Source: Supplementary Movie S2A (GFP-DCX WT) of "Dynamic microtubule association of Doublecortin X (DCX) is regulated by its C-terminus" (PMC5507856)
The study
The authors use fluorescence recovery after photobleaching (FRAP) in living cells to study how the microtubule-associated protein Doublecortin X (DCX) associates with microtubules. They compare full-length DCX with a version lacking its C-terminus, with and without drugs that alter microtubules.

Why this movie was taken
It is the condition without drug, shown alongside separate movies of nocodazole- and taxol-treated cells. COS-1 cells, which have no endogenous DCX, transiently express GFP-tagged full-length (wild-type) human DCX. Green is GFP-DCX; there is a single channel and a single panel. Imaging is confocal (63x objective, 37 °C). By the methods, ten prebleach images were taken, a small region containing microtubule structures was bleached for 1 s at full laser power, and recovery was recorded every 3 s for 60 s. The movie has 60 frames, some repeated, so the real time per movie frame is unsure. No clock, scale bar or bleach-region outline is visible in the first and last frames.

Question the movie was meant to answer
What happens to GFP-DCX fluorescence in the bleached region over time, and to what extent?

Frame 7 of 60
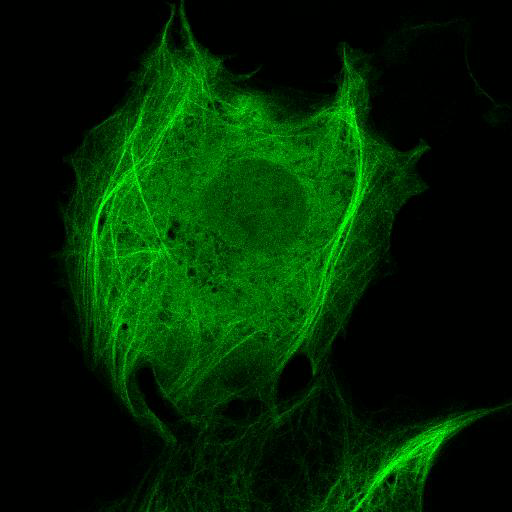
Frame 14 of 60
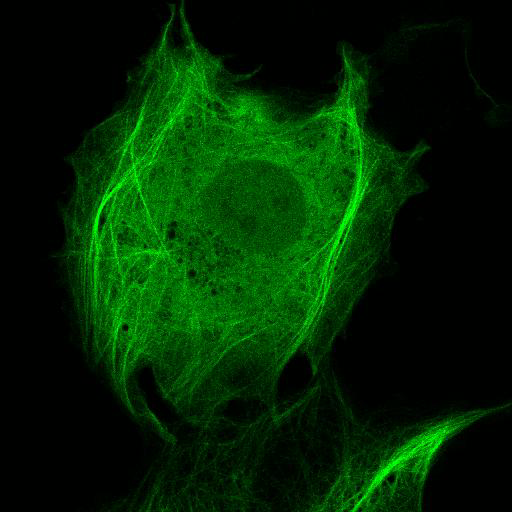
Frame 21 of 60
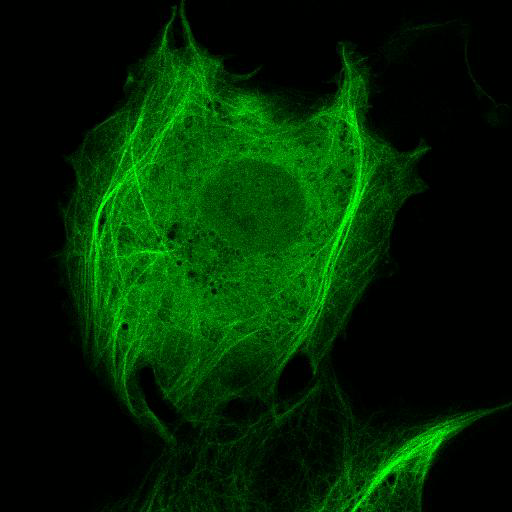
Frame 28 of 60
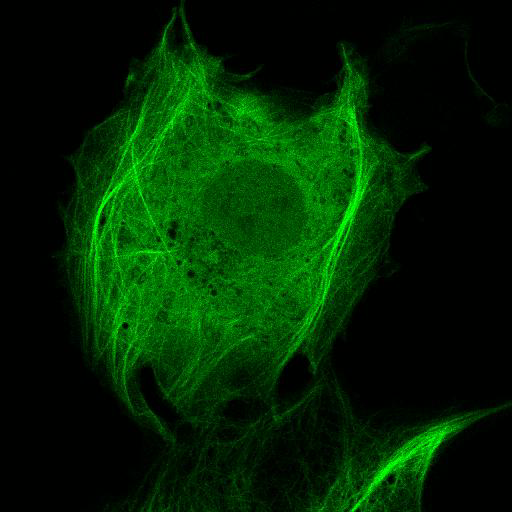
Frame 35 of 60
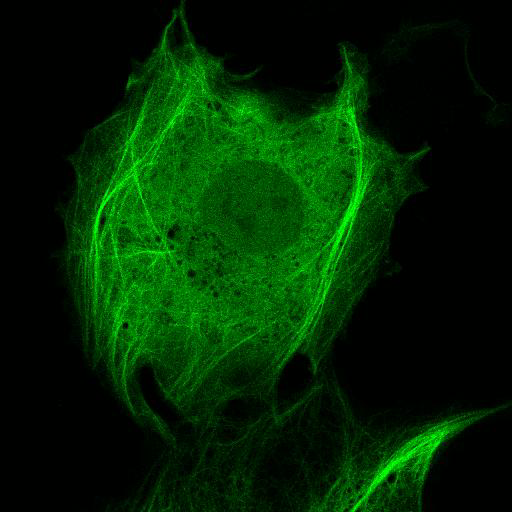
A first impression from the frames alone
Dark vesicle-like spots transiently encircle a small GFP-DCX-rich centre. Around frames 23-28 the dark spots form a rough ring around a compact brighter patch. Neither ring nor patch is obvious in frames 1-12, and the patch is hard to pick out by about frames 30-36. The notes treat these spots as jostling organelles and place a possible organising centre at the neighbouring convergence. A DCX-bright focus surrounded by organelles beside the nucleus is another candidate for the centrosome or Golgi centre, so the obvious convergence may only be a bundle crossing. It could equally be a cytoplasmic island between vacuoles that came into focus. The arrangement is visible; its identity is a guess.

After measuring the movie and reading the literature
Vesicles surround a perinuclear patch that briefly brightens
In one cell, a patch of cytoplasm about one micrometre wide, lying among small dark organelles beside the nucleus, brightens for about ten frames; the arrangement is faintly present throughout, and neither the cause of the brightening nor the identity of the patch is known.

First, what could not be settled. There is one event in one cell, one optical plane and no centrosome, Golgi or endosome marker, so the patch cannot be identified. The test of my earlier focus explanation came out against it: of 100 dark spots across the cell only 52 darkened in frames 22-31, with a median change of -0.1 grey levels, and sharpness follows the patch in some regions but not in its own vesicle zone.

What is seen: beside the nucleus lies a field of organelles that exclude GFP-DCX. Within it a compact patch becomes conspicuous in frames 22-31. Its centre rises from 97-106 to 121 grey levels, against cytosol at 106, and falls back to 107-111. This exceeds a block-shuffled null (p=0.008) and the largest change in the nucleus (15.7 against 4.7). Drift, repeated frames and the distant bleach do not explain it.

It is not the assembly of a ring. A local maximum stays within about 4 px throughout, most of the surrounding sectors are dark before and after, and the number of dark spots does not rise. Nor is the event exceptional: it ranks 15th of 530 local brightenings in the field and second of 26 in the vesicle zone.

I therefore favour a persistent island of cytoplasm between organelles, at 60%. Why it brightened is untested: local z movement, vesicle clearance or additional bound DCX remain. A 14% excess over cytosol argues against clearance alone.

A centrosome is possible. Against it, filaments point to the neighbouring convergence rather than the patch, though DCX bundles may bypass the centrosome. In five other movies no similar transient was noticed, by eye. Two of the five have a persistent bright focus among vesicles: S3A, whose two sharp spots resemble a centriole pair, and the taxol cell. Another untreated GFP-DCX WT cell has none by the ring score, 0 of 342 maxima. That score also responds to filament meshes, so it cannot identify the structure.

The source measures recovery on bundles; the figures opened, including 3 and 4, and the supplementary zooms do not treat this region (text). The nearest paper opened, PMC11853475, describes organelles layered around the centrosome. What remains new is a single unidentified patch changing brightness, which is of low interest without z-stacks and pericentrin.

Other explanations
1. Centrosome or pericentriolar zone, moving or changing in z: about 25%, and it may coincide with the island. For: juxtanuclear, compact, vesicles around it; best ring score of 15 bright maxima in this vesicle zone. Against: filaments point to the neighbouring convergence (radiality 0.56 at y=246, x=164) rather than the patch (-0.17, 26th percentile); the patch is broader and dimmer than the S3A spots (about 4-7 px, 1.4-1.8 times local intensity). The radiality test is weak because DCX bundles need not be centrosomal. No marker exists, so the needed test cannot be run. 
2. Genuine local recruitment of GFP-DCX or short microtubules: about 12%, raised because the focus test failed. For: excess over cytosol. Against: no filament seen growing from it. It may also occur inside either structure above. 
3. Noise or acquisition artefact: about 3%. Nucleus floor, block shuffle, drift, repeated frames and bleach position all speak against it.

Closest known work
Nearest opened: PMC11853475. Its legend places recycling endosomes around the centrosome in uninfected fibroblast-like cells, with sorting endosomes and trans-Golgi around them and lysosomes further out. Same: concentric perinuclear organelles. Differs: no DCX, no brightening event. 
PMC8834581 (opened): review of Golgi-centrosome proximity; same region, no DCX patch. 
PMC7726794 (opened): DCX microtubule nucleation and stabilisation; the passages found report no centrosomal DCX focus. 
PMC10354229 (not opened, abstract): pericentriolar endolysosome cloud in activated macrophages. 
PMC5507856 (source, opened): same movie, region not discussed. 
Left as new: only that one unidentified GFP-DCX patch among such vesicles changes brightness over about ten frames. Searches covered titles and abstracts only.

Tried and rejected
Whole-cell focus change: not supported, 52 of 100 dark spots darken, median -0.1; my earlier support from one vesicle was selective. Ring assembly: spot count flat. Core-ring anticorrelation: absent, rho -0.12, p 0.41. Ring score as a specific signature: rejected, since it is complete in 4 of 5 other movies, including 103 of 255 maxima in delta C. Patch as aster centre: not supported, while the same map finds the visible convergence. Uniqueness: rejected, rank 15 of 530. Noise, drift, repeats, bleach: do not account for it. Gaussian widths vary 6-15 px because the ring biases fits.

